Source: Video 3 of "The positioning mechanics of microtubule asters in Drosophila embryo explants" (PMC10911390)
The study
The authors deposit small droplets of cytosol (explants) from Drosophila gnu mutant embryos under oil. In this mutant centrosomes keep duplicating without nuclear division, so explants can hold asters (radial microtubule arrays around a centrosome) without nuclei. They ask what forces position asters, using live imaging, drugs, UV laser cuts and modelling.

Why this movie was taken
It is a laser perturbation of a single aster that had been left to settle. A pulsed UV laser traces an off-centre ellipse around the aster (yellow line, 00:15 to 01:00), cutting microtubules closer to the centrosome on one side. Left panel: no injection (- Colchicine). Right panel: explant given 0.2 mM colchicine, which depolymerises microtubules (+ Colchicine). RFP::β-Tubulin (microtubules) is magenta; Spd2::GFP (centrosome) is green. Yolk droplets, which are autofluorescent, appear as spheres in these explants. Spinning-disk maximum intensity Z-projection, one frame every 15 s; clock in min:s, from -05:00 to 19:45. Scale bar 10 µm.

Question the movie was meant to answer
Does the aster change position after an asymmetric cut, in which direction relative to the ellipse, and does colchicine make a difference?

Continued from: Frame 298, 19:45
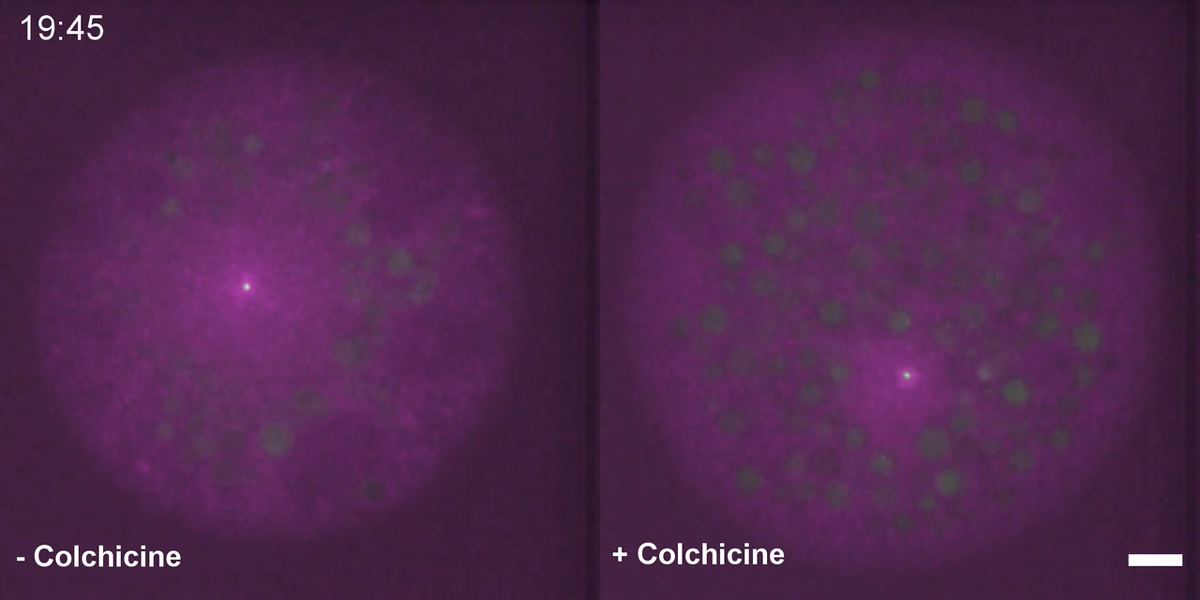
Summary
A single centrosome, marked by Spd2, nucleates a radial microtubule array whose forces and drag set its position. Before the cut (-05:00 to -00:15), the untreated aster crept at roughly 0.4 µm/min or less while its fibres turned over. The asymmetric cut (00:15 to 01:00) sent it toward the shortened side, about 2.3 µm in the first minute afterwards. It slowed from about 02:15 and was nearly still by 03:30; its total displacement by 07:30 was nearly 5 µm. Longer radial fibres became clear on the shortened side only from about 05:00, and streaks approached the boundary by 10:45, but comparable fibres did not return on the opposite side. The aster then drifted back about 3 µm by 19:45, recovering roughly two thirds of its lost distance from the droplet's centre (about 5 µm before, nearly 10 at most, 6.5 at the end). Growing microtubules probably push outward, so losing resistance on one side displaces the aster. Fading of the far-side array and regrowth of the near side could both end the motion, and regrowth may slowly reverse it. In colchicine, the centrosome sat in a small halo without long fibres and only drifted slowly. Spd2 rose and then fell at both centrosomes after the cuts.

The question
For these two explants the answer is clear. The untreated aster moved away from the ellipse's centre, toward and across its nearer edge; the frames from 00:15 to 02:00 show this best, and 07:30 shows the shifted position. Colchicine made a difference: that centrosome moved only about 0.2 µm during the cut, then crept toward the ellipse's far end at about its pre-cut speed, so laser-driven flow is an unlikely cause. The direction favours net pushing over net pulling. The mechanism is only partly answered, because pushing against cytoplasm is inferred, weaker pulling is not excluded, and each condition has one explant, with different starting positions and yolk content.

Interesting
1. The untreated aster partly returns after about 10:45. This could reflect a weak centring force once microtubules regrow. My confidence is moderate, because the steps are no faster than pre-cut creep, trailing yolk moved with the aster during one of them, and fibres fade as it returns. Tracking many cut asters for longer, with uncut controls and with tracked plus ends, would separate centring from drift.

2. The colchicine centrosome drifts nearly 4 µm between -00:15 and 19:45, but its tubulin-rich, yolk-poor halo moves less than about 1 µm, so the centrosome crosses the halo rather than carrying it. Surrounding yolk also moves much less, so flow is a poor explanation. The halo may therefore be a cytoplasmic domain left by the former aster rather than short microtubules anchored at the centrosome; what moves the centrosome is unknown. I am confident of the relative motion, not of its cause. EB1 imaging, photobleaching recovery and tracer beads would test these ideas.

3. Spd2 rises after the cuts by more than a third in the untreated explant and more than half in colchicine, peaks between about 06:00 and 09:00, then falls, while each centrosome stays a single resolvable focus. A pulse with and without a full array points to the centrosome itself. In normal syncytial embryos Spd-2 rises and falls each cycle, probably driven by Polo kinase (PMC9156973). A response to the laser is not excluded, since both explants were cut; uncut explants imaged the same way, with Polo and a centriole marker such as Asterless, would distinguish these.

